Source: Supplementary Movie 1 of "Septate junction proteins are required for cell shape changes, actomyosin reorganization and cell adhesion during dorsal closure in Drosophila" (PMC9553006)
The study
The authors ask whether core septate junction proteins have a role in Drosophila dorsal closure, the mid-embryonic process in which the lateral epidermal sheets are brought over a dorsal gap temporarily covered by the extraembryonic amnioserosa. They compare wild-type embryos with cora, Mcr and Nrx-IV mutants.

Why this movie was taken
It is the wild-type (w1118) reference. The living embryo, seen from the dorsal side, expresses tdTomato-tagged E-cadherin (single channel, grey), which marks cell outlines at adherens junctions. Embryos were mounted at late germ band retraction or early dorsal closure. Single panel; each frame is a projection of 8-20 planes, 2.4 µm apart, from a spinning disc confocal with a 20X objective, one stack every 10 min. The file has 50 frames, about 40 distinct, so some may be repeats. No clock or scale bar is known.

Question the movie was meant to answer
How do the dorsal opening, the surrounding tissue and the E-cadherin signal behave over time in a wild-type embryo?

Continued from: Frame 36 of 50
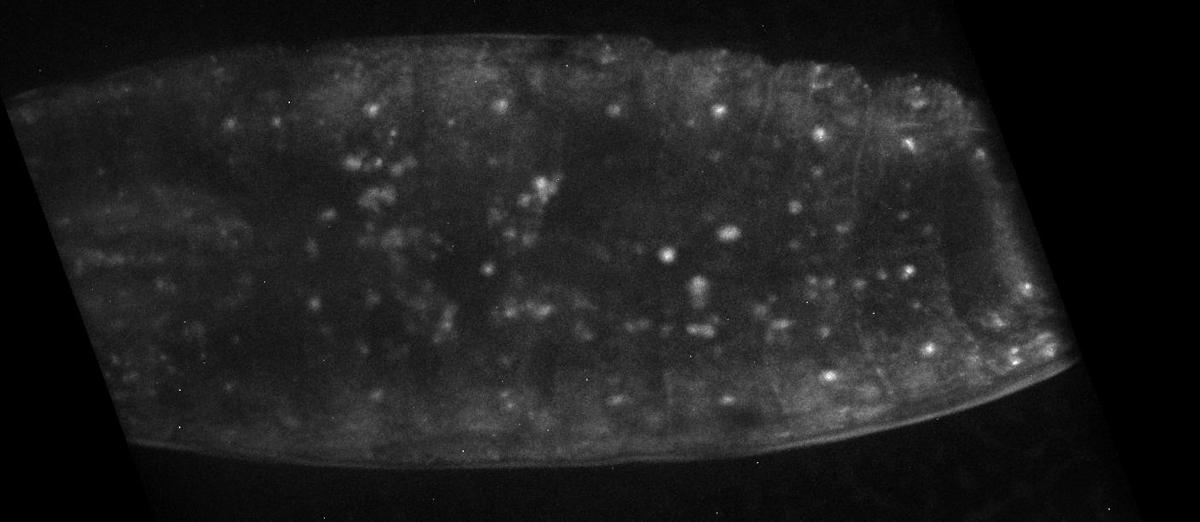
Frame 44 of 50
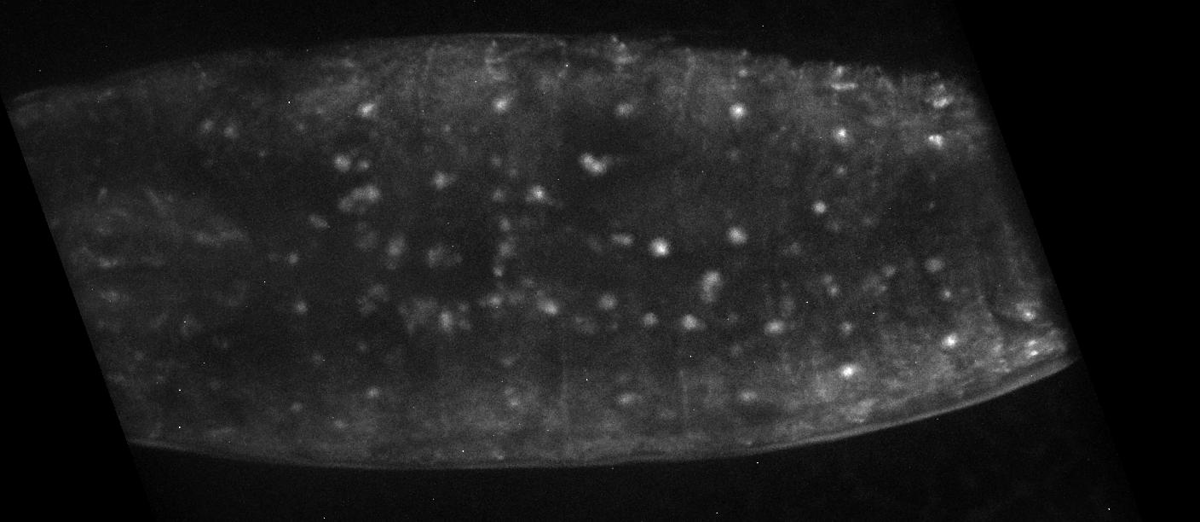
The closed trunk epidermis keeps lengthening, while organs beneath it keep reshaping. Images are still shown in identical pairs, so this interval spans four new time points, about 40 minutes if the repeats add no time. The segmental flank puncta spread along the body axis by about another 4–6%, gradually and on both flanks; in position it is mainly the posterior ones that move tailward. The furrows that notched one flank margin become shallower, so the deepening I reported did not last; stretching the segments would smooth them, though a slight roll could too. No gap reopens at the midline.

Inside, the bright cluster in the mid-trunk draws out into a string and then splits, with one body moving tailward. Beside it, puncta form a row across the midline that persists, and another row runs lengthwise to one side. Such ordered rows could be junctions in a folding tube, perhaps the midgut at a constriction, or bodies lodged in the clefts between organs; the marker cannot identify the tissue. The two bright bodies move apart by about another third up to frame 40, then fluctuate at a slightly smaller spacing, so that movement has largely stopped.

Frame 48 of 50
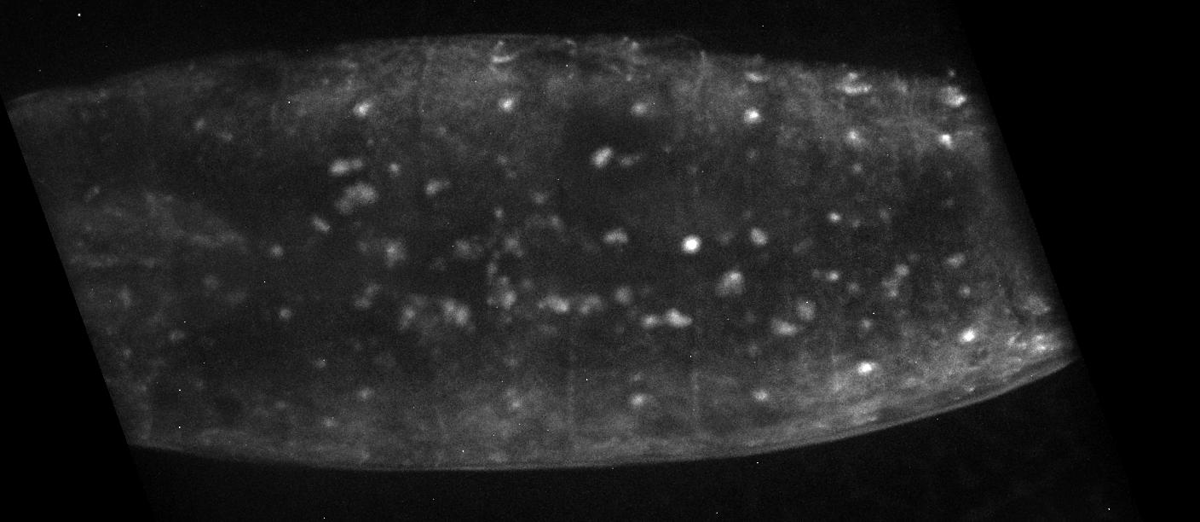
The trunk epidermis is still stretching along the body axis, while the organs inside keep rearranging. With images still repeated in pairs, only two new time points pass, about 20 minutes if the repeats add no time. The segmental flank puncta spread by another 2–5%: the foremost move slightly headward and the rear ones tailward, so a drift of the whole embryo cannot explain it. The spacing again grows most between the foremost puncta, which fits stretching toward the head better than even flattening toward the viewer. The midline stays sealed.

Inside, the row of puncta across the mid-trunk loosens, then leaves a shorter, bent string, so the persistence I reported was temporary. The lengthwise row beside it lasts, and two of its puncta draw together. One bright body moves tailward faster than the flank puncta, mostly early on, closing part of the gap to its neighbour. Such uneven shifts fit a tube, perhaps midgut, that is still folding or contracting; carried debris could explain single bodies. The brighter signal at the end is widespread and follows a dimmer frame, so it does not show new E-cadherin.

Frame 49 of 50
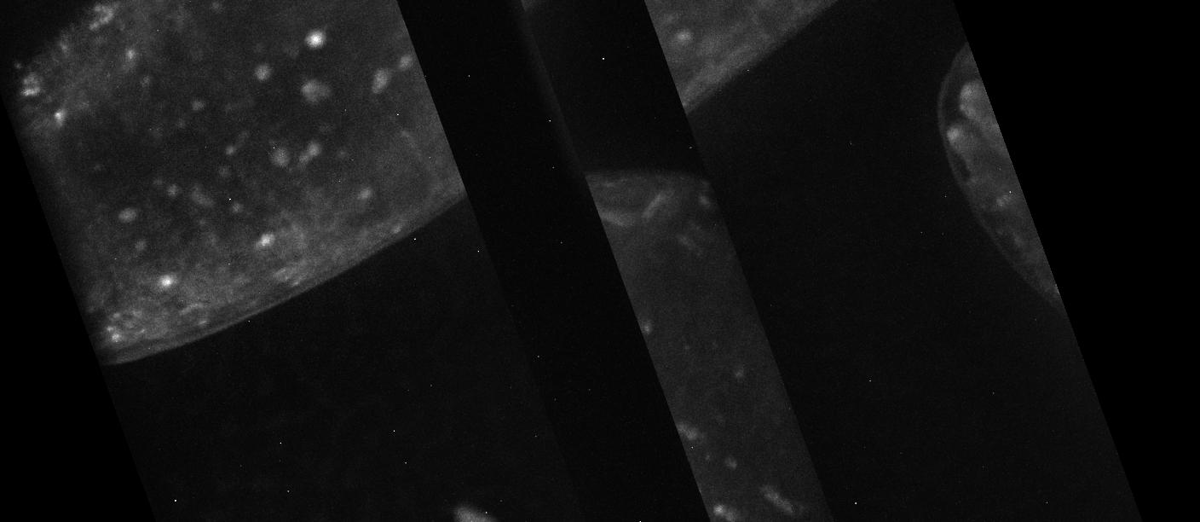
This frame gives no usable evidence of what the closed embryo did over the interval of up to 10 minutes. The single continuous trunk is replaced by separate pieces of tissue lying at different angles, cut by straight parallel edges. Tissue does not tear like that, and a twitching or rolling embryo would stay in one piece, so a stage shift or misassembled image is the likely cause; rupture or reopening of the back should not be inferred.

The largest piece still has a smooth flank margin and bright E-cadherin puncta like those of the earlier trunk, so it may be the same embryo displaced and turned, but I cannot match its puncta with confidence. The others, two of them with rounded ends, could belong to neighbouring embryos.

Epidermal stretching, internal organ movement and midline integrity therefore cannot be followed here. The completed closure seen earlier still stands as the wild-type result.

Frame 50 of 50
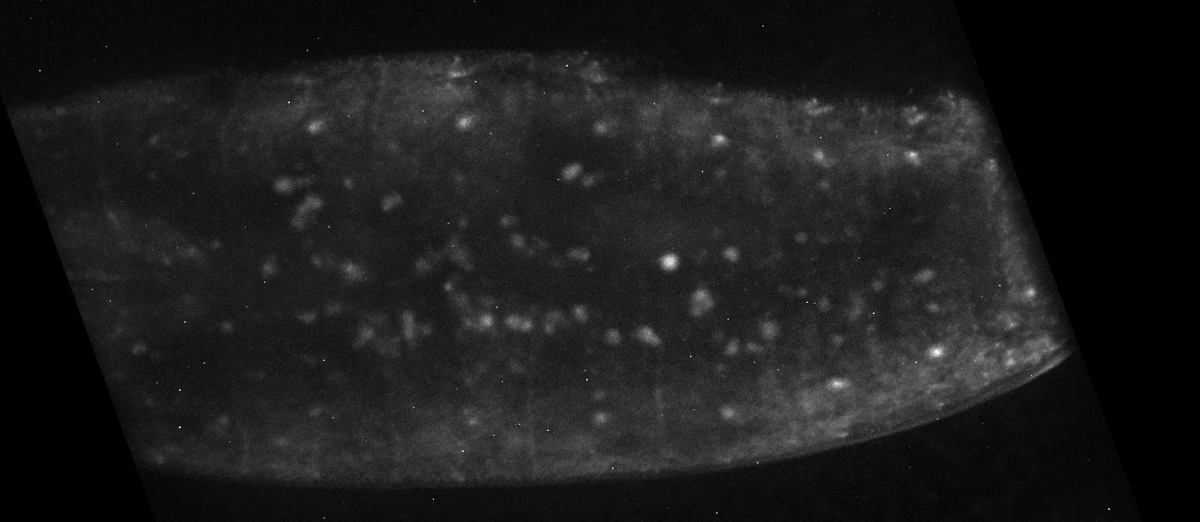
The embryo is intact and its back is still closed, so the broken-up view one frame earlier came from stage or image assembly, not from rupture. The trunk is again one continuous body with both flank margins, no dorsal gap and roughly one E-cadherin punctum per segment on each flank. Rear flank spacing resembles that in the largest displaced piece, but such spacing is nearly the same in every rear segment, so it does not prove that the piece was this embryo. Compared with the last readable frame, about 20 minutes earlier, the flank rows are about 3% longer and the foremost puncta have again moved headward most. The trunk epidermis is therefore still stretching, although the whole embryo has also shifted.

Inside, the lengthwise row of puncta is still present, joining a bent string in the mid-trunk. This ordered arrangement could be junctions of a folding tube such as midgut, or cell bodies lodged between organs; its identity remains unproven.

Overall, wild-type closure went from shortening and widening of the opening to rapid inward flank movement with posterior-led zipping, then sealing by about frame 22–23, while the remaining amnioserosa signal disappeared and the flank epidermis lengthened. Mutant embryos can be compared with this sequence.

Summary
Dorsal closure draws two lateral epidermal sheets over the amnioserosa. In other studies, amnioserosa contraction, a leading-edge actomyosin cable and canthus zipping supply the force, and adherens junctions transmit it. Times assume 10 min per new image. Frames 28–47 are identical pairs, so frame 28 is 270 min and frame 50 about 390 min if repeats add no time.

From 0–60 min the tail epidermis converged at the midline, and the opening shortened while its mid-trunk part widened by roughly a quarter; only its posterior end began to narrow. This fits the end of germ band retraction. The flanks then advanced at mid-trunk, and by 90–100 min the opening was eye-shaped. From 100–170 min both flanks moved in by similar amounts while amnioserosa cells shrank and crowded. The posterior canthus led, and by 140–170 min its fork moved headward in a way that fits zipping. The anterior region collapsed into a line by 190 min, and no opening was resolvable by 210–220 min.

The E-cadherin-rich midline line shortened from both ends while the last pocket closed and was gone by about 270 min, so it was probably mostly tucked-under amnioserosa. From about 150 min the flank epidermis also lengthened along the body axis, mostly toward the head. The back stayed sealed to the end, with one unreadable frame (49), while internal puncta rearranged.

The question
The movie clearly answers how the opening behaves: it shortens and widens, then narrows quickly, and seals without reopening (frames 1–23, then 25–48 and 50). The surrounding epidermis is answered partly. Its bilateral advance (frames 8–22) and lengthening (frames 16–50) are clear, but its cells and cable are not resolved. E-cadherin is also answered partly. It outlines the amnioserosa, concentrates where cells crowd, especially posteriorly (frames 10–18), and disappears from the midline during and after sealing (frames 19–28). Crowding, focus and loss of protein cannot be separated. One wild-type embryo gives a reference, but it cannot show whether septate junction proteins are needed.

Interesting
1. The posterior canthus sharpened and advanced well before the anterior end collapsed, and rounded granules appeared just behind it. Tail convergence may prepare that corner for zipping, and delamination, reported to be common there (PMC12402285), may help. The asymmetry is fairly certain here, its cause is not. Measure both canthi in several embryos, laser-cut the tail epidermis beforehand and add a caspase sensor.

2. Segmental flank puncta spread along the body axis, starting around frame 16, before closure was complete. Between frames 18 and 50 the tracked rows grew by about 45% on both flanks; the foremost interval grew by about 60–75% and the rearmost by about 20%. This may reflect epidermis being drawn headward during head involution. Confidence is fairly high for the stretch and low for its cause, because flattening or tilting could contribute. Track an epidermal membrane marker in 3D and block head involution.

3. Internal puncta formed ordered rows that bent, broke and reformed. They may be junctions of the folding midgut, or rounded amnioserosa debris, free or inside macrophages. Confidence is low. Combine E-cadherin with midgut, amnioserosa and macrophage markers, imaged faster and deeper.

